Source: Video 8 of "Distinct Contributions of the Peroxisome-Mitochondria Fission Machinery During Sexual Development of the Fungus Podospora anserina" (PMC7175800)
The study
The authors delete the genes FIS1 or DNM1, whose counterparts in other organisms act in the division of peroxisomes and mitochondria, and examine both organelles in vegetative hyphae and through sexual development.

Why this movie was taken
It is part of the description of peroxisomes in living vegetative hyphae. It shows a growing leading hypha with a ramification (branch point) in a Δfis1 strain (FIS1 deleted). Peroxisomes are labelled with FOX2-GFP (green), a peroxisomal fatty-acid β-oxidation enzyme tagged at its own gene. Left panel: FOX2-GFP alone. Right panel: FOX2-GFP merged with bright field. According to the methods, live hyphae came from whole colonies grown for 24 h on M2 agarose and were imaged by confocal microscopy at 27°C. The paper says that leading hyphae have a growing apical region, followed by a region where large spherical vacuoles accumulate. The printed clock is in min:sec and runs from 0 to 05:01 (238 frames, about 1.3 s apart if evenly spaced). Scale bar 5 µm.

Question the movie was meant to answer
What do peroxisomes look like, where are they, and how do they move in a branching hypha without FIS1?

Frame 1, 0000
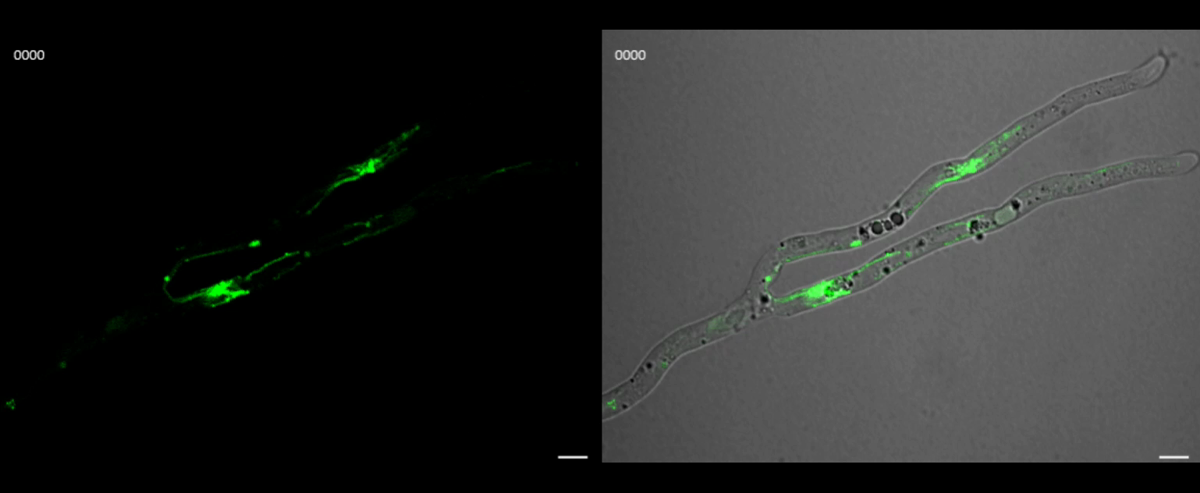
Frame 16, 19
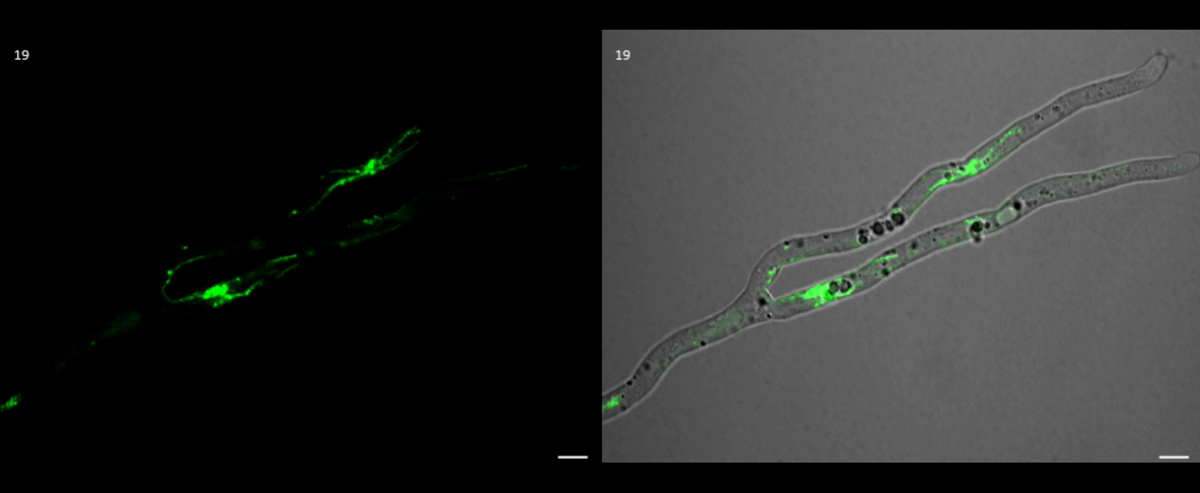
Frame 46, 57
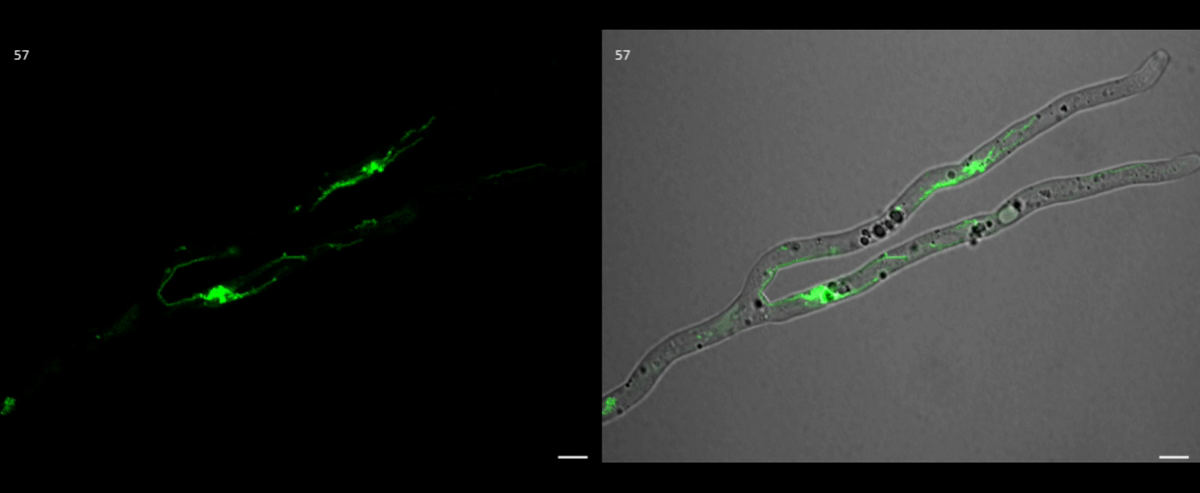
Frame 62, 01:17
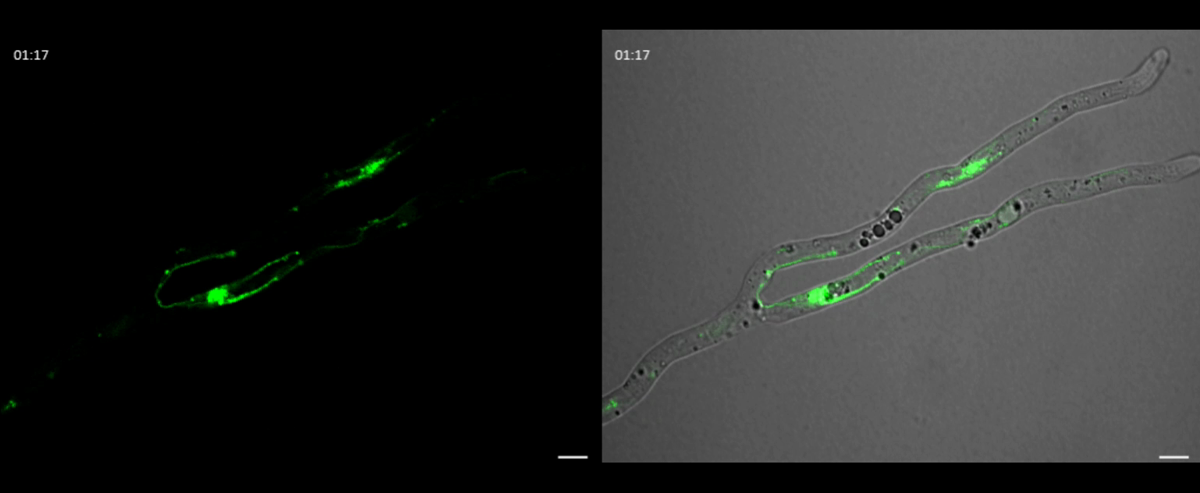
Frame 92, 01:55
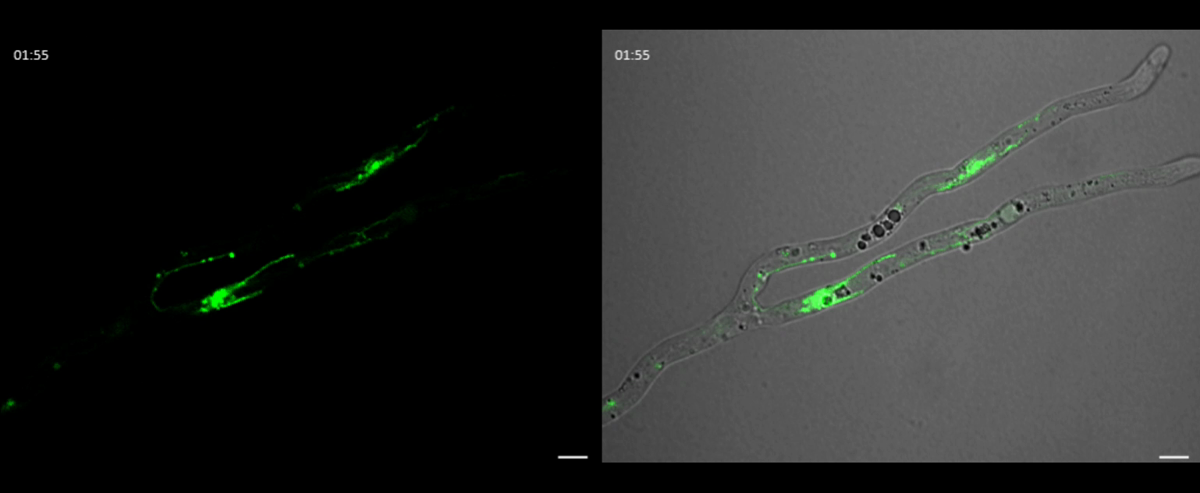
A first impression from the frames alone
One peroxisome spans two branches and is pulled back out of one of them. Seen: a tubule of more than 20 µm runs from the lower tangle around the fork. Over the movie its bulb withdraws about 10 µm toward the fork and the bead at the bend shifts the same way, while the lower tangle advances away from the fork relative to the wall. The bend sharpens into a V late on. Inference: without division, growth of two branches may cause a tug-of-war over one organelle, and the branch holding the larger mass may win, leaving uneven inheritance. Stepwise bulb movement also allows motor pulling.

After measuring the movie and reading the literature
Undivided peroxisome straddles a fork and draws back
In one fork of a fungus that cannot divide its peroxisomes normally, a long peroxisome-like tube bends round the fork and its free end draws back about 9 micrometres in five minutes, but the film does not show that the larger mass in the other branch pulls it.

The claim that one branch pulls a peroxisome out of the other needs tests this film cannot give: bleaching for continuity, cutting for recoil, labelled motors, and many forks. What follows rests on one tube at one fork.

Peroxisomes that cannot divide grow into long tubes, and a forking hypha must share them. Here a FOX2-GFP thread 20-27 µm long runs from a bright tangle in the lower branch, round the inner corner of the fork, to a bulb in the upper branch. The hypha slides about 8 µm, so I measured against the walls. The bulb still draws back 8.7 µm while the tangle advances 5.5-6.9 µm, and it moves against droplets around it, which go 6.8 µm toward the tip. The withdrawal is real; by frame 205, before registration becomes uncertain, it is already 8.4 µm. Two details fail: the bead at the bend first goes the other way and sits beside the tube in some frames, and the V is the shape of the wall.

Is it a tug-of-war? Evidence is mixed and leans against. Bulb and tangle-core speeds are not positively correlated. At 102-121 s the tangle advances 1.5 µm and the bulb goes 1.5 µm back toward its own tip, with the wall in register. At 121-191 s the bulb withdraws 4.2 µm with the core still. One other tube of the same tangle withdraws about 6 µm with no sister branch involved. Against my reading, the bulb does correlate with the tangle's trailing edge in frames 1-205 (r = 0.45 at one smoothing), though not in frames 55-205, when the bulb is in focus. Simulations show that the test would miss full coupling to the trailing edge in about a third or more of cases and half coupling in most. Rigid coupling to the core is unlikely; slow elastic pull is not excluded. Independent shortening of the tube end, with forward carriage of the tangle, is my preferred account at about 50%; its cause is untested.

The paper cites this movie for clusters held at forks and plots unequal sharing (Fig. 2G). Fig. 2C, Supp. Fig. 4A (apparently this hypha) and Supp. Fig. 5C show peroxisomes straddling or sitting at forks. I found no passage on the withdrawal. Retracting peroxisomal protrusions are known in human cells (PMC5888202). What is new is one time course.

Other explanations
1. Tug-of-war, the lower mass reeling in the upper arm (about 25%). For: similar net displacements, taut-looking course, motion against local flow, trailing-edge correlation in frames 1-205. Against: no coupling to the core, opposite motion at 102-121 s, 8.4 µm of withdrawal by frame 205 against 3.2-4.3 µm of advance, length varying 20-27 µm. A slow elastic pull remains open.
2. Motor-driven retrograde movement of the bulb (about 20%; could also be the cause under the best account). For: steps and reversals. Against: no label of tracks or motors; the largest step (2.7 µm, 44-53 s) overlaps a defocused bulb.
3. Several peroxisomes in line rather than one (about 20%, independent of the others). For: beads, a locally dim shaft. Against: a thread visible in most frames. Untested.
4. Drift or focus artefact (under 5%). Drift makes up much of the image-frame motion, but the withdrawal remains 8.4 µm by frame 205, before registration becomes uncertain.

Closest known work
PMC7175800 (source, opened): same strain and apparently same hypha; undivided tubules, clusters retained at forks, unequal sharing. Left as new: only the time course of this one straddling tube.
PMC5888202 (opened): in PEX5-deficient human fibroblasts with peroxisome-targeted MIRO1, long peroxisomal protrusions extend and can quickly retract, taken as elastic membrane and motor pulling. Same: a peroxisomal tubule that withdraws. Differs: human cells, fission genes not deleted, no fork.
PMC6719073 (opened): in Hansenula polymorpha pex11 cells the large peroxisome stays in the mother and a small part pinches off into the bud; Myo2 pull is proposed to be too weak to move the whole. Same: retention against pull between two compartments. Differs: yeast bud, residual fission.
PMC9882315 (search listing only, a check, not opened): Woronin bodies move both ways on early endosomes in Aspergillus.

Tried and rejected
- Threshold tracking of the tube end fails before frame 60 (dim shaft beside a blurred bulb); path tracking used instead. An early correlation using that end is not relied on.
- Bend bead as a mark on the tube: it lies beside the tube in some frames.
- Lower-wall and outside-bead templates disagree with visible positions; not used.
- Edge-based registration correction in the last frames hit its search limit; not used for net values.
- Upper-arm fluorescence rises and falls with focus, so no claim of material transfer.
- Movie 7 kymograph too crowded and out of plane to score retraction.
- Trailing strand on the lower wall: end position too noisy.

